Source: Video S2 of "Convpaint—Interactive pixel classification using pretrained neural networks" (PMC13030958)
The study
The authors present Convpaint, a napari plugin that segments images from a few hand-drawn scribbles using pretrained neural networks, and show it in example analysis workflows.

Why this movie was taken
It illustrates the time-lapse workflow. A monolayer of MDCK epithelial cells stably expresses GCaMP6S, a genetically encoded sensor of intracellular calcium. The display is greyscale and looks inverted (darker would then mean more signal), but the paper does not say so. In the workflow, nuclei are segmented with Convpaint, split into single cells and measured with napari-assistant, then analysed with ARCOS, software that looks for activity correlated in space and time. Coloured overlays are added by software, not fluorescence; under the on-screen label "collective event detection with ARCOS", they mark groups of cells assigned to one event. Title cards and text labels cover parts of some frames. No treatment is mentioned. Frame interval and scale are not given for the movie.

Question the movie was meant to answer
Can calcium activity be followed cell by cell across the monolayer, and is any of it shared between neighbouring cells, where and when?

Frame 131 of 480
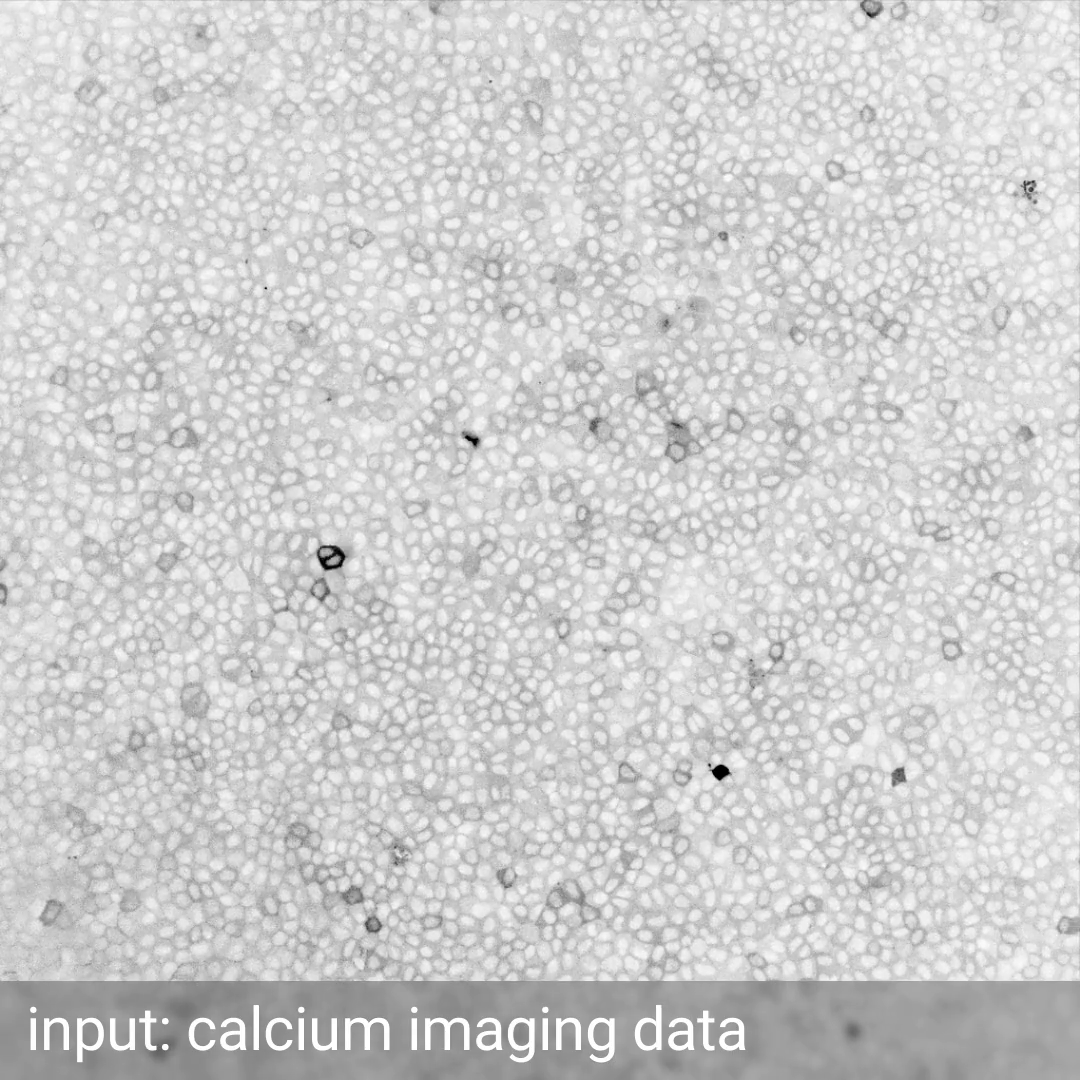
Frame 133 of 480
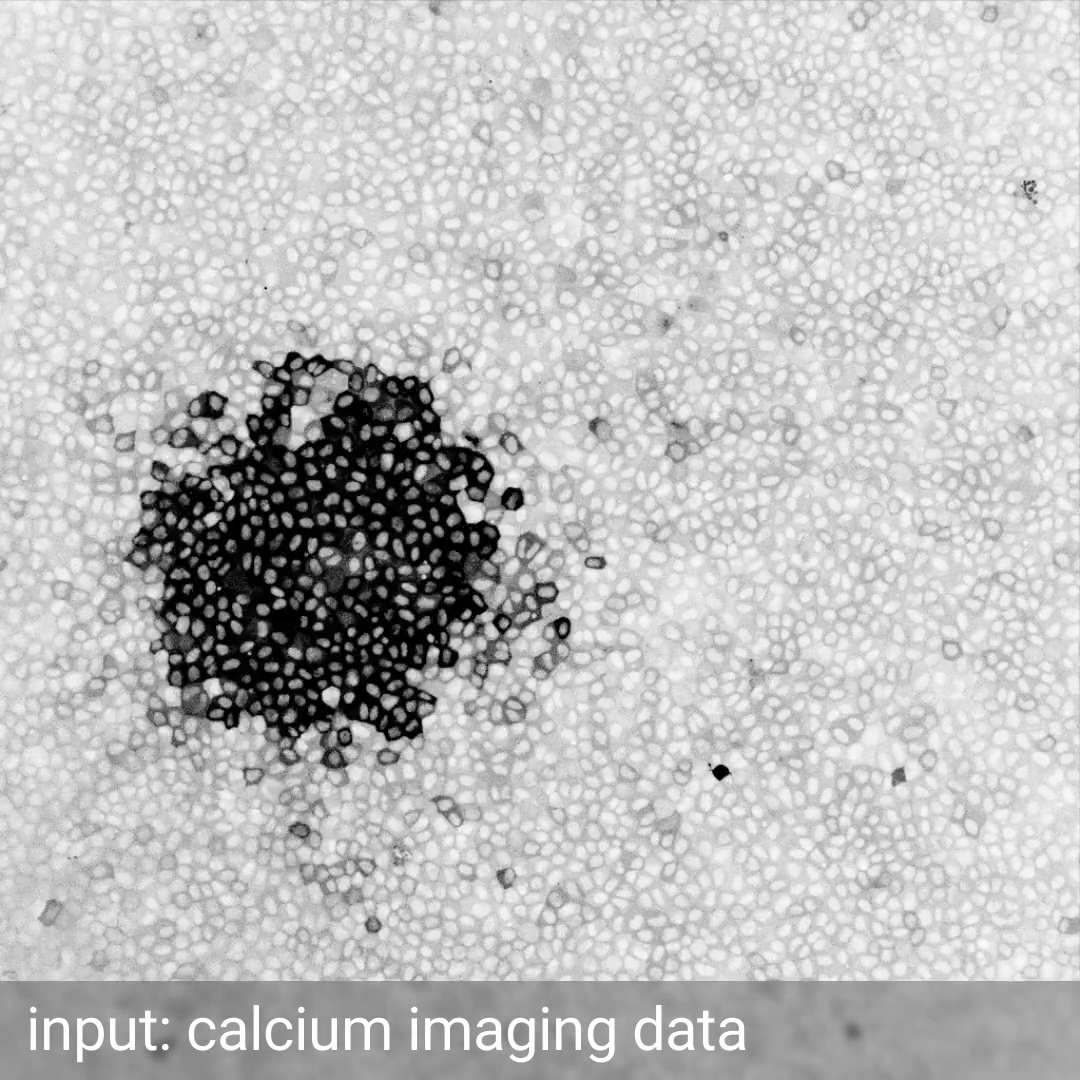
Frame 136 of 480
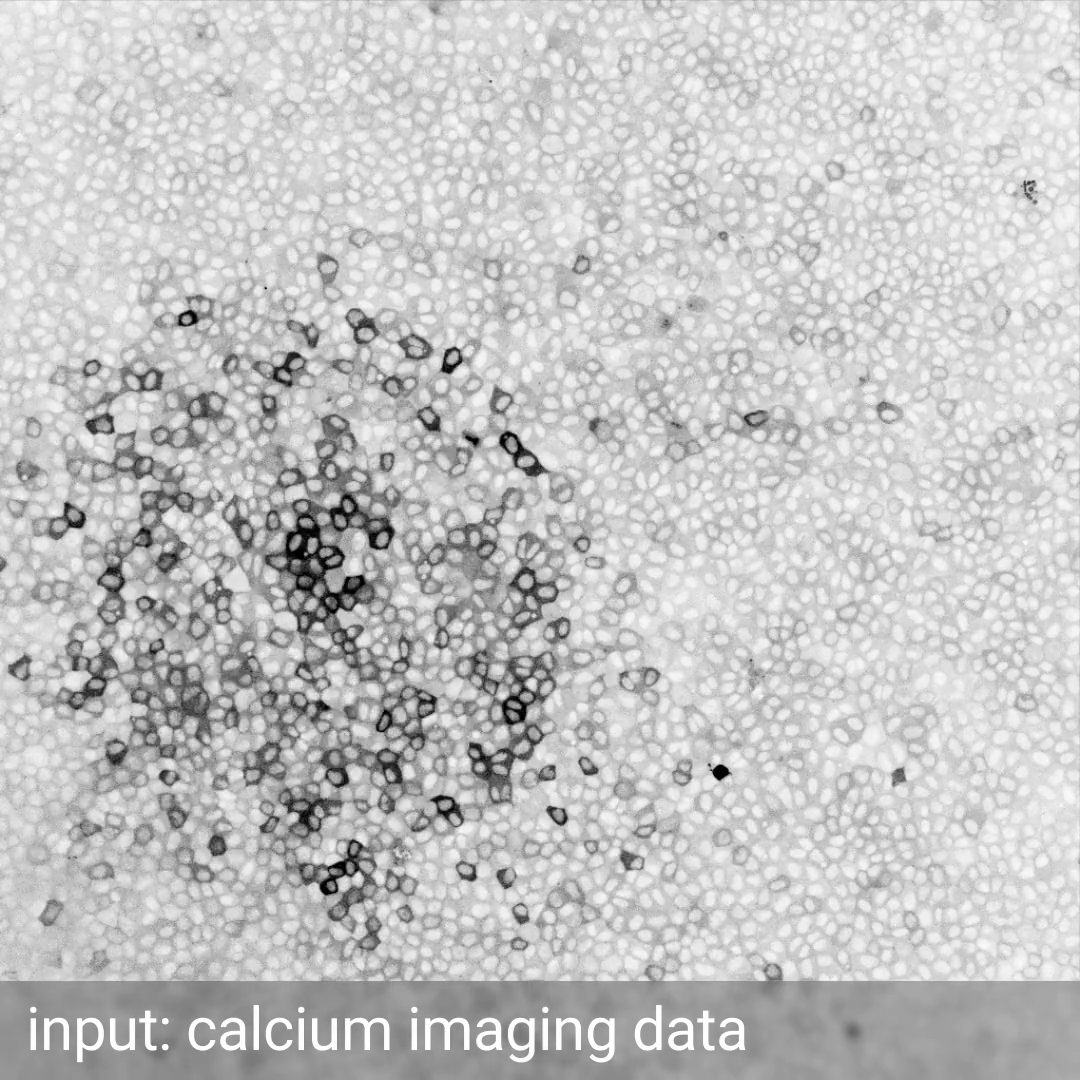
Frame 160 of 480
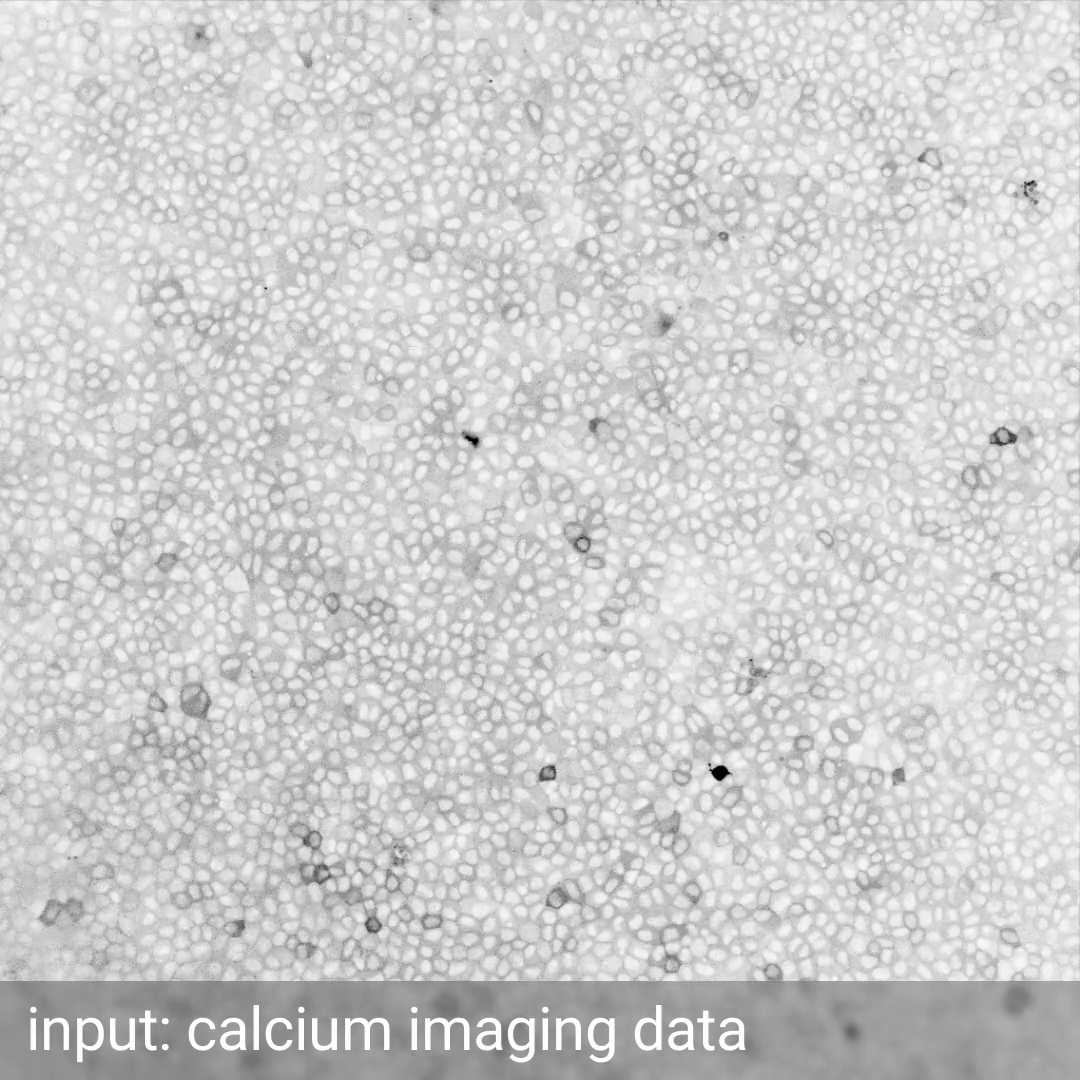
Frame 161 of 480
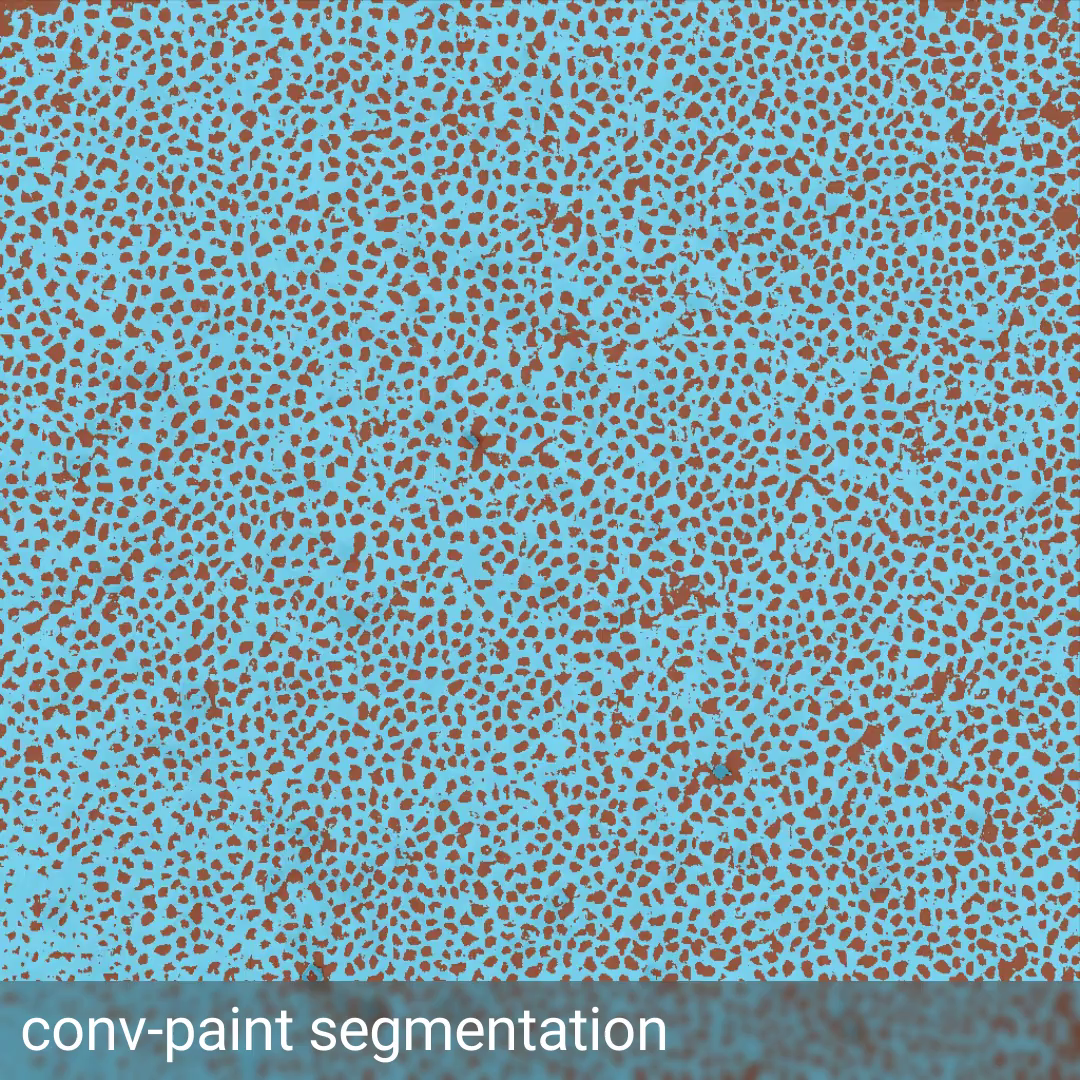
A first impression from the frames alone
The source pair dims while its responders are still high, then fires a second time without launching a second broad wave. In the raw pass the pair is strong at 131, dimmer around 134 while most responders remain high, and strong again at 136-138 within a core that recovers last. No second expanding front follows. Inference: the source may keep making IP3 or admitting calcium, while surrounding cells are refractory or have depleted stores. The second rise could also be a signal returning from the neighbours.

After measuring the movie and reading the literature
Calcium wave's starting cells fire again, locally only
The cell pair that lights up first in the largest calcium wave dims within about 15 seconds and then brightens again for about 20 seconds without sending out a new wave, a pattern seen at the origin of 2 of the 6 multi-cell events in this one recording.

In 2 of 6 multi-cell calcium events in this MDCK sheet, the cells at the origin dim and then fire again without launching a second front. The cause is untested: no drug, calcium-free or gap-junction condition exists here, and the unclipped raw data could not be reached.

The largest wave begins at frame 131 in one tight unit, two nuclei in a shared outline, and one frame later fills a disc of about 140 px radius. The pair's cytoplasm goes 229, 250, 188, 170, then back to 231 at frame 138. The peaks are partly clipped, the dip is not, and the nuclei show the same shape (131, 66, 111). The field neither moves nor blurs. Among 380 cell masks within 200 px the pair has the largest re-rise by frame 139 (55-57 units, next 38), although 11 of 534 responders match it later or farther away. The neighbours were not uniformly brighter during the dip, as the first reader implied: ring averages at 134 were 132-163 against 170 for the pair, though some contacts were much higher.

The second rise does not spread. All 138 cells at 25-120 px rose at frame 132; at 135-139 only scattered ones did, while outer cells were dim enough to show a front. One or two touching cells did follow.

The frame-114 event repeats this: its core falls from 251 to 175 and returns to 214, with 0-2 of 230 surrounding cells rising, against 67 during the first spread. The other four do not clearly: 87 is a plateau with a small bump, 98 re-rises together with its contacts, and 106 and 109 are mainly single transients.

My reading is a persistent local drive at the origin plus a one-off front. A fuzzy dark body beside the pair disappears across the wave and may be a damaged or extruding neighbour. Against this, it was fading beforehand, the front's fitted centre is nearer the pair, and event 114 has no such body. Refractory neighbours remain possible, but some nearby cells do fire again. Ordinary oscillation also remains possible: 22 of 210 responders at 40-150 px re-rise by over 20%.

The source paper plots the late-recovering core as an ARCOS tail, not the dip and re-rise. Persistent proximal calcium in astrocytes is the nearest result I opened; repeated peaks are known after wounding. Takeuchi et al. could not be opened. I score it as a new case of a known kind.

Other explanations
1. Refractory or store-depleted neighbours, the first reader's idea (about 0.3, may coexist). For: every one of the 138 cells at 25-120 px had just fired at 132. Against as sole cause: one or two touching cells re-rise, single cells at 56-83 px rise strongly at 143-151, and event 98's contacts re-rise with it. No refractory test is possible here.

2. Ordinary oscillation of a strongly stimulated cell (about 0.35, overlaps). For: 22 of 210 responders at 40-150 px and 43 of 242 at 150-250 px show a later nuclear rise >20% of their first peak (the distal counts may include first arrival). Against: the pair has the largest early re-rise within 200 px.

3. Signal returning from neighbours (about 0.1). Near cells have a shoulder at 134-136 as the pair rises; order is not resolved at about 5 s/frame.

4. Focus, drift, clipping or glare (<0.03 for the dip). Field is sharp and still, dip frames unclipped; glare would fill a dip rather than make one (inference). Clipping does limit comparison of peak heights.

5. One binucleate cell or two coupled sisters, not two independent cells: traces almost identical. Counted here as one unit.

6. The pair is first responder to a nearby damaged body, not the source (about 0.3). Against: front centre, and no such body at event 114.

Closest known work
Nearest opened: PMC5640625, touched astrocytes: a large rise in the touched cell, persistent proximal calcium (>120 s) and transient distal responses. Same: proximal persistence with one broad transient. Left as new: a dip and re-fire at a spontaneous origin in MDCK that does not relaunch a front (not in the passages read).

PMC6409003 (opened): wounded corneal endothelium, 64% of responders oscillate, IP3-dependent, with more peaks away from the wound to rows 7-10. Same: repeated peaks within a wave. Differs: here the strongest early re-rise is at the origin.

PMC8601605 (opened): wing-disc model with initiator and standby cells. Same: special source cells. Differs: model, tissue.

PMC10945702 (opened): MDCK, about one tenth of calcium transients evoke spread of PKA activity. Same: calcium rises that do not spread. Differs: readout.

Not opened: Takeuchi et al. 2020, the data source, not found in PubMed Central; it may already show origin-cell traces. PMC10750190, PMC5317010, PMC3629559: openings in search results only.

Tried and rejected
Drift, focus and clipping as causes of the dip: rejected. Overlay passes as a check: overlays hide the pair and replay the same recording, so they are not replicates. An all-responder ranking of early re-rises put distal cells first, because their trough precedes the first wave's arrival; redone within 200 px. The dark body as centre of the front: not favoured, and absent before event 114. A blob-loss ranking with window 111-130 was contaminated by event 114 and redone with 121-130. My earlier count of 26 of 224 was wrong; it is 22 of 210.

